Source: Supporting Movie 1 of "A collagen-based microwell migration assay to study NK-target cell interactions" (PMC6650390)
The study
The authors embed human natural killer (NK) cells, from blood donors and cultured with IL-2, together with K562 leukaemia target cells in a type I collagen gel inside microwells (450 µm sides, 300 µm deep). They film them by confocal microscopy at 37 °C and track individual cells in 3D to study migration and contacts with targets.

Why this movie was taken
It illustrates the automatic 3D tracking of single NK cells. NK cells were loaded with Calcein red-orange and targets with Calcein green, dyes that label the cytosol of living cells. The movie is greyscale; the white objects are probably the NK cell channel, but this is not stated. Left panel: XY view; right panel: XZ view of the same volume (which end is the well bottom is not labelled). Coloured lines (red, blue, green, yellow) are the tracks of four individual NK cells, the same colour in both views. Stacks of 36–39 sections, about 8 µm apart, were taken every 2 min for 9 h; printed clock 0 to 540 min. Scale bar 50 µm.

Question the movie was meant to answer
How do individual NK cells move through the collagen matrix over several hours?

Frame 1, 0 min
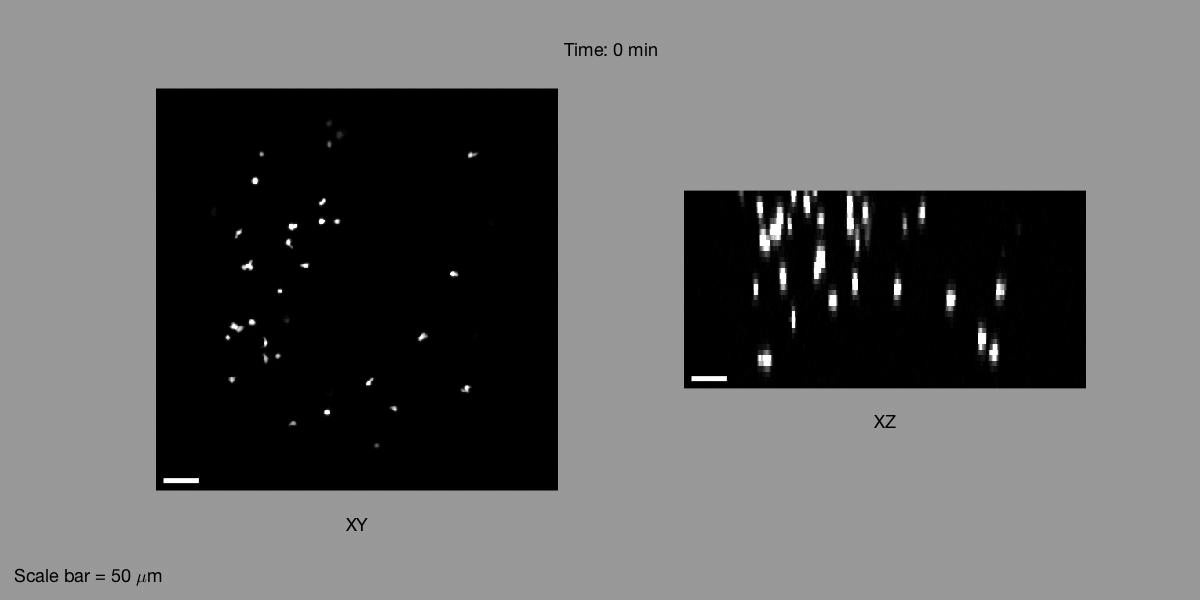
Human NK cells, probably the only cells shown here, sit suspended in a type I collagen mesh that stands in for tissue interstitium, with K562 leukaemia cells sharing the well unseen. K562 cells carry almost no MHC class I, so they cannot hold NK cells back through inhibitory receptors, but an NK cell must first reach one and touch it. In other 3D matrices, lymphocytes do this by amoeboid crawling: actin pushes a leading edge into the pores, while myosin contraction squeezes the nucleus and rear through, with little need for strong adhesion or matrix digestion. IL-2 keeps these cells activated and generally motile. The experiment asks how each cell searches: how fast, how persistently, and with how many pauses.

At the start, roughly thirty cells retain calcein, which requires active esterases and an intact membrane, so they are alive. They are already distributed through about 240 µm of depth, truly embedded rather than settled on one surface, though unevenly: they crowd one side of the well and one end of its depth, probably reflecting how the gel was loaded and set. Several look elongated or irregular in XY, which hints at polarised, crawling cells, although some may be touching neighbours; the stretch along Z is mostly optical. No tracks exist yet, so motility is still untested.

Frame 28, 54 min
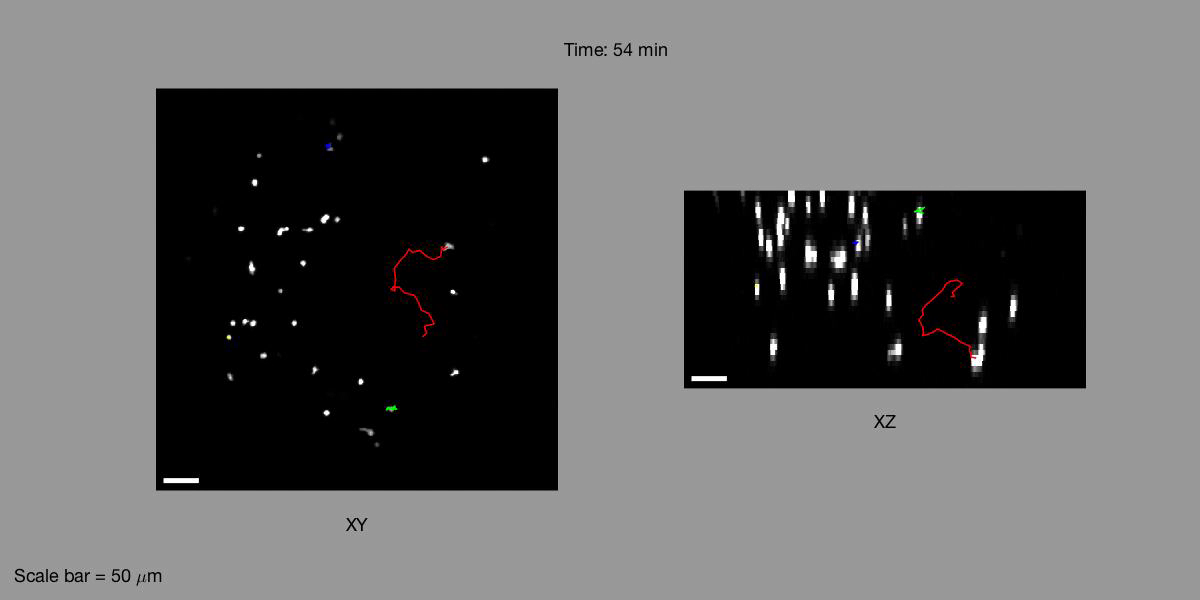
The NK cells differ sharply in motility. The red-track cell crawls continuously through the gel, while the blue and yellow cells stay almost fixed and the green cell only wiggles within about 15 µm. Because these neighbours hold still, gel drift cannot explain the long track, so it reports active migration. The roaming cell covers roughly 250 µm in 54 min, near 5 µm/min, but ends only about 150 µm from its start because it curves back in a broad arc. Between 18 and 28 min it looks stalled in XY, yet it travels some 30 µm through depth, which a flat view would have scored as a pause. Such smooth runs broken by turns fit amoeboid crawling, with the actin-rich front probably reorienting as it meets new pores.

Several untracked cells also relocate, so the rover is not unique. The stationary cells may be resting, less activated, trapped in tight pores, or holding unseen K562 cells; their viability is not in doubt while they retain calcein.

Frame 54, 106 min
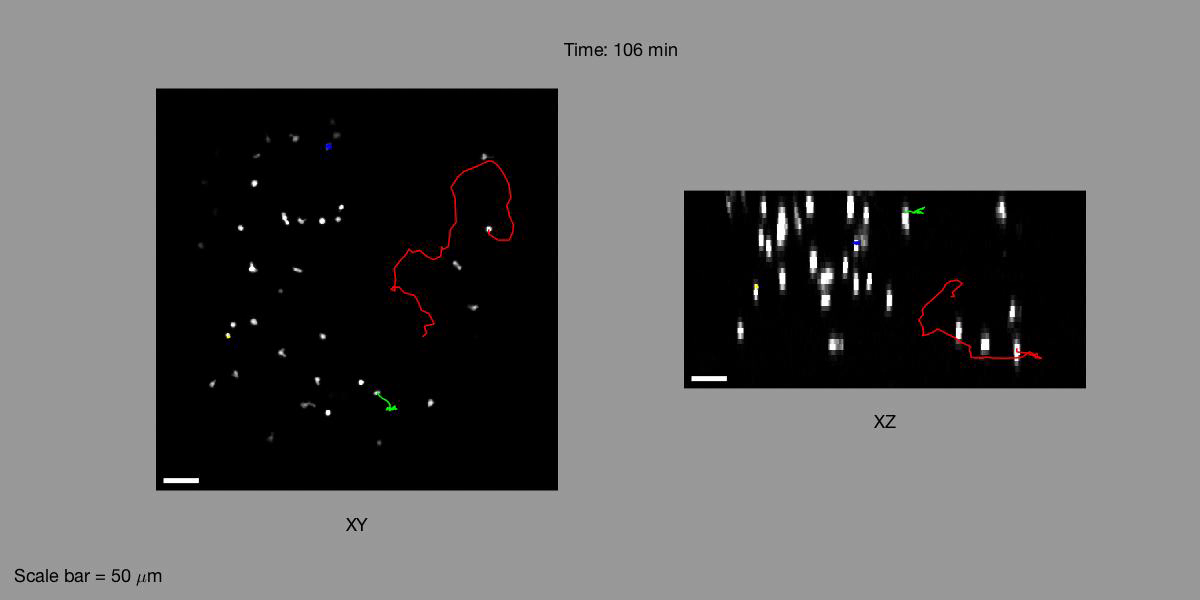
The red-track NK cell keeps searching without a clear pause, while the green-track cell switches from local wiggling to travel. The rover crawls roughly 300 µm in 52 min, about 6 µm/min, yet its hairpin loop leaves it only some 60 µm from where it stood. Having earlier changed depth freely, it now stays within about 10 µm of one level and turns near the outer limit of the cell population. The well floor or wall may be guiding it, though dense collagen or spontaneous repolarisation could do the same. It passes beneath or above an untracked cell, apparently touching it in XY, but about 70 µm of gel separates them in depth.

The green cell holds its place until about 98 min, then moves around 30 µm by 106 min. Its earlier arrest was therefore reversible, perhaps a rest, a pore it finally cleared, or release from an unseen target. The blue and yellow cells remain arrested.

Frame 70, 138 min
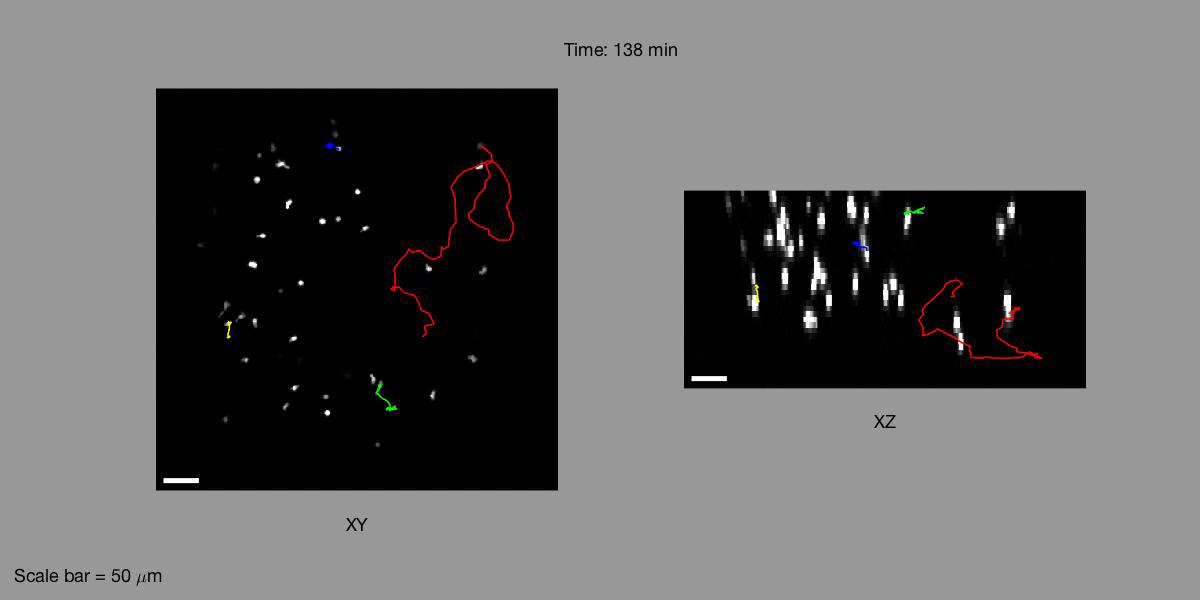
All four tracked NK cells now migrate, so arrest in this gel is a temporary state, and the idea that the blue and yellow cells are permanently trapped weakens. The yellow-track cell moves about 30 µm by 116 min, equally across the gel and through depth, then stops. The green cell waits until after 122 min, takes one step of about 15 µm and halts. The blue cell starts only after 132 min, covering 15–20 µm. Such stop-and-go probably reflects repeated loss and rebuilding of an actin-rich front, or pores that delay the nucleus, though unseen targets could also hold cells.

The red-track cell crawls on at about 5 µm/min, leaving the level it had followed and moving some 55 µm through depth, so any boundary guidance was not binding. This brings it to the depth of the neighbour it earlier bypassed. The two merge in both XY and XZ near 130 min, so they probably touch, yet the track continues beyond without a visible stop. At such closeness, an identity swap by the tracker cannot be excluded.

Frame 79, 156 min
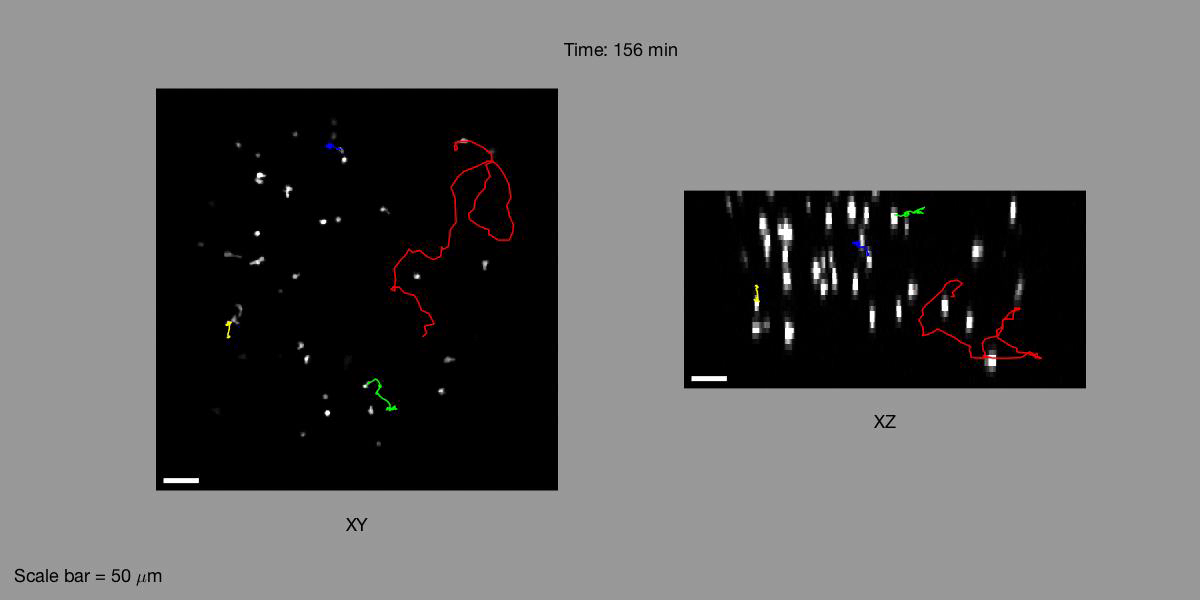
The red-track NK cell turns back through depth, retracing the dimension it had just explored rather than its XY path. Between 138 and 148 min it crawls nearly 60 µm, almost 6 µm/min. It then slows sharply, shuffling over perhaps 20 µm until 156 min at about the same deep level it followed before; deep here means toward the lower edge of XZ, as the well floor is not marked. This second halt in descent revives the idea of a well floor or gel interface that redirects cells without trapping them, although a dense collagen region could do the same. The neighbour it passed closely stays behind at its own depth, so the encounter leaves no lasting pair.

The green-track cell steps again by roughly 20 µm, mostly after 152 min, as an untracked cell separates from its vicinity; whether the two had touched is unclear. Blue and yellow barely move, confirming that their earlier starts were brief bursts. One untracked cell nears blue in XY, but probably lies some 90 µm away in depth.

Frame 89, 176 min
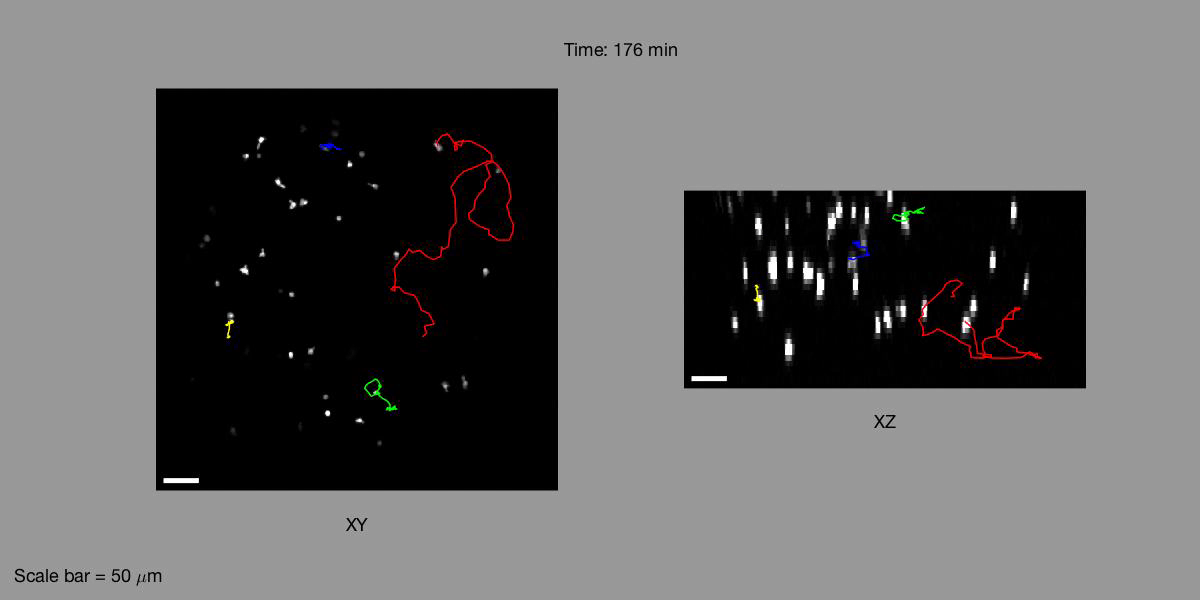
The NK cells share a similar crawling speed and differ mainly in how long they rest. The red-track cell lingers at its deep level until about 162 min. It then repolarises and climbs roughly 50 µm through depth by 176 min, near 5 µm/min, so the boundary, if there is one, again diverts it without holding it. In XZ it seems to touch an untracked cell, but XY places that cell probably over 300 µm away.

The blue-track cell makes a step of 25–30 µm between about 164 and 172 min, reversing its earlier direction at 3–4 µm/min, then turns back. Its motor machinery therefore seems intact and only intermittently engaged, and a dim cell sits under the track end, although a tracking error remains possible. The green-track cell turns back and closes a loop about 20 µm across, re-searching nearly the same gel. Yellow barely moves. Such short steps and reversals probably reflect an unstable actin-rich front, or local obstacles, and cover little new territory.

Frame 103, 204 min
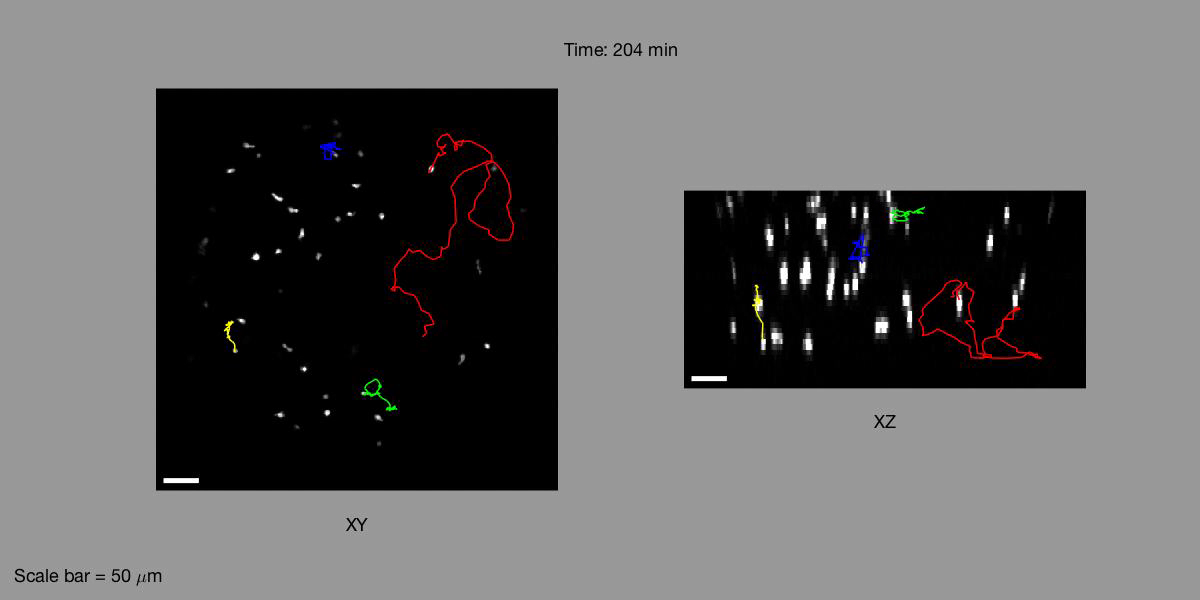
The yellow-track NK cell changes from resting to sustained migration, the clearest support yet that these cells differ more in how long they pause than in whether they can crawl. It shifts only about 15 µm, near 180–186 min, until about 190 min, then travels roughly 50 µm through depth by 204 min, near 4 µm/min and almost in one direction. It has probably stabilised a single actin-rich front after a long unpolarised rest, although clearing a tight pore or leaving an unseen target would look the same.

The red-track cell climbs another 50 µm or so by 194 min, at a slower 3 µm/min, while moving little in XY. It then turns sideways and slightly back down. It has returned to about its starting depth, but probably over 200 µm away in XY, so it is sampling new gel.

The blue cell shuttles within about 30 µm in XY and more in depth. Its track also leaps about 30 µm through depth and back near 192–196 min, toward a separate faint cell, so part of this motion is probably tracking error. The green cell makes only small moves near its old loop. Their motion without net progress suggests polarity that does not persist.

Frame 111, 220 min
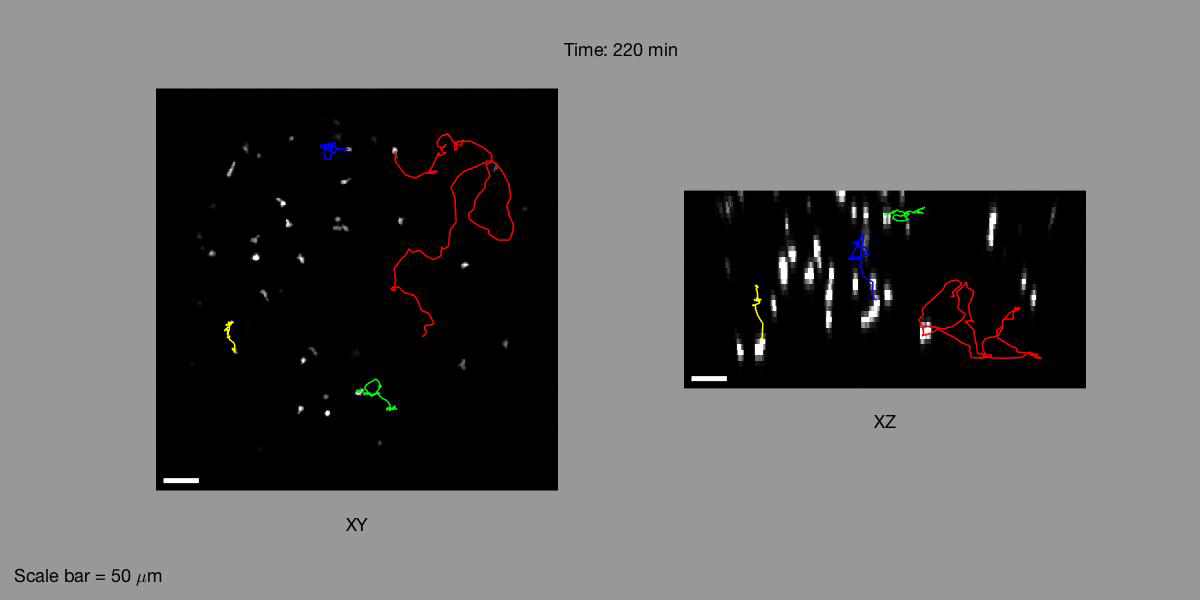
The red-track NK cell repolarises without a boundary to explain it and speeds up. It crawls down about 35–40 µm by 214 min, then travels sideways in a smooth arc, covering roughly 75 µm in XY between 210 and 220 min, or 7–8 µm/min. This turn lies well above the deep level where it stalled before, so spontaneous switching of the actin-rich front, or local pore structure, can redirect it as well as any floor. Its apparent contact in XZ is with a cell probably about 100 µm away in XY.

The blue track leaves its shuttling zone for a directed descent of about 55 µm, slowing after 214 min. This suggests its polarity has stabilised. The faint signal left near the old site is a separate, nearly still cell already visible there earlier, so it is no sign of an identity swap, though crowding in depth keeps one possible.

Yellow barely moves, so the migration I called sustained was another burst. Green shifts under 10 µm.

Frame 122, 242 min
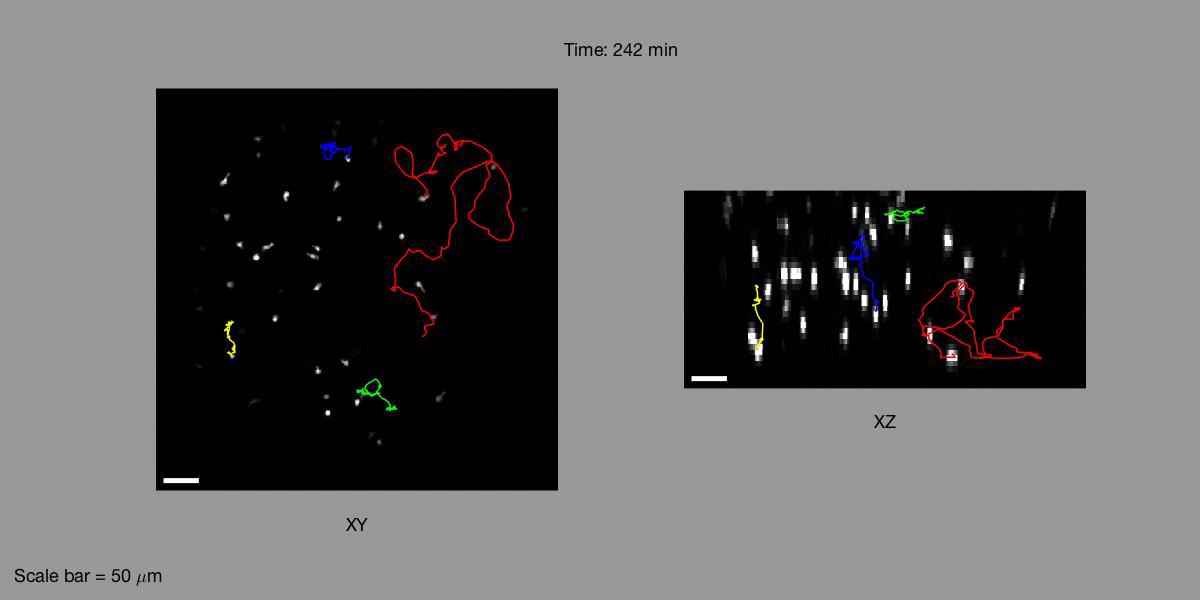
The red-track NK cell meets its deep level again and keeps crawling along it, which strengthens the idea of a floor or gel interface that steers migration. It first curls through a tight loop, then descends about 35–40 µm by 232 min. It next follows that level for some 50 µm until 242 min, near its usual 5 µm/min. No cell visibly settles deeper, as expected at a boundary, although dense collagen or chance reorientation remains possible. Its new path crosses its old one in XY but about 40 µm deeper, so it is not re-searching the same gel.

Untracked cells on the sparse side also travel, at least one probably covering 70–80 µm at 3–4 µm/min. They move differently from the rover, so bulk gel flow is an unlikely cause, and sustained crawling is not confined to one cell. Blue and yellow each advance only about 10–15 µm, and green hardly moves, as if none has maintained a persistent leading edge.

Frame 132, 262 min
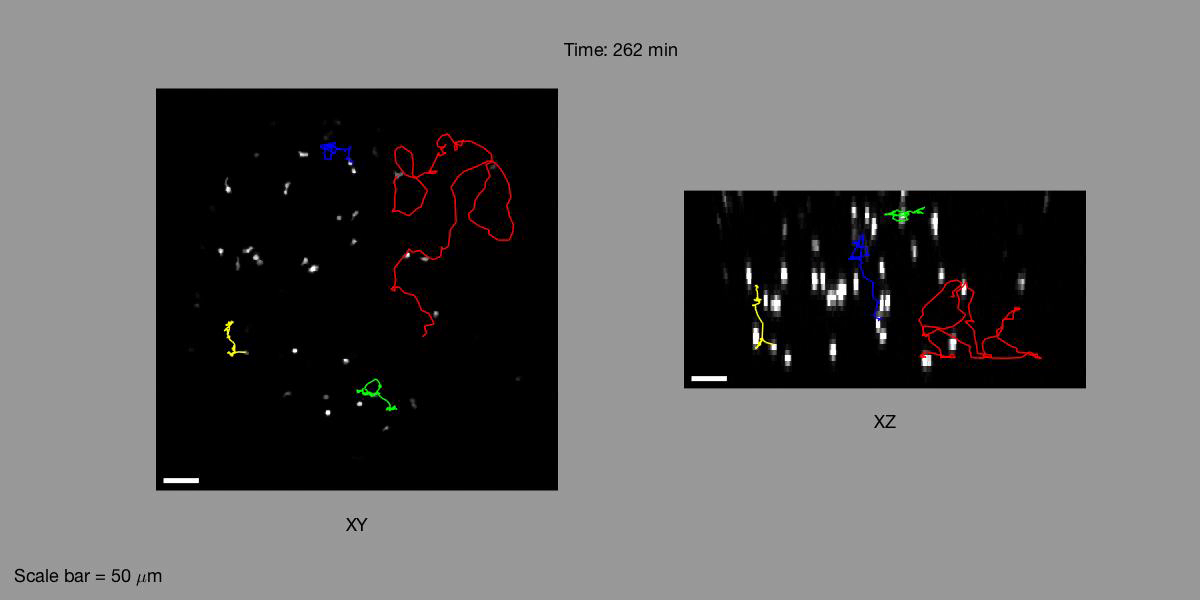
The red-track NK cell still searches without a rest, now almost entirely along its deep level. It crawls roughly 100 µm in 20 min, close to its usual 5 µm/min. Two turns, near 248 and 252 min, leave it only about 45 µm from where it was. Over this stretch the gel surface or well floor probably limits climbing while the cell still steers freely in the plane, much as lymphocytes do when confined to a surface. An untracked cell, probably far away in XY, slides about 30 µm at nearly the same depth and then stops around 252 min. Two cells sharing one limit favours a boundary over a local patch of dense collagen.

The yellow-track cell rests until at least 258 min, then shifts 15–20 µm sideways by 262 min, another burst at full crawling speed. A cell travels under its track end, dim in XY but distinct in XZ, so the move is probably real. The blue cell creeps about 15 µm and green stays nearly arrested.

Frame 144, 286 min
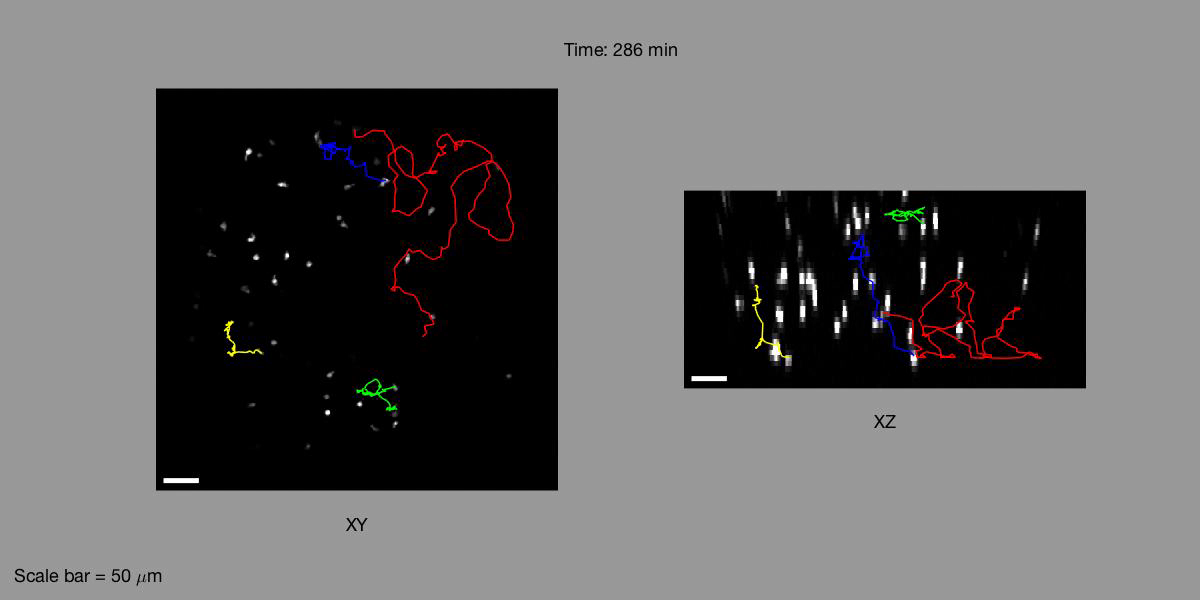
The blue-track NK cell converts halting creep into directed migration, and its arrival strengthens the case for a boundary in the gel. It stays nearly still until about 270 min, then crawls some 80 µm by 286 min, about 5 µm/min, descending roughly 55 µm to the red cell's former deep level. The yellow cell also steps down to about this level after 270 min and largely stays there. Three tracked cells, widely separated in XY, now share the same limit, so a well floor or gel interface explains it better than local dense collagen.

The red-track cell shows that this limit does not trap cells. It repolarises and climbs roughly 60 µm by 284 min while moving sideways, still near 5 µm/min overall. It seems to meet the blue path in XZ, but about 40 µm separates the paths in XY, so contact is unlikely.

The green cell takes two short steps of 15–20 µm, near 262–268 and 280–286 min, the second partly downward. A cell sits under the track end each time, so these are probably real bursts rather than tracking jumps.

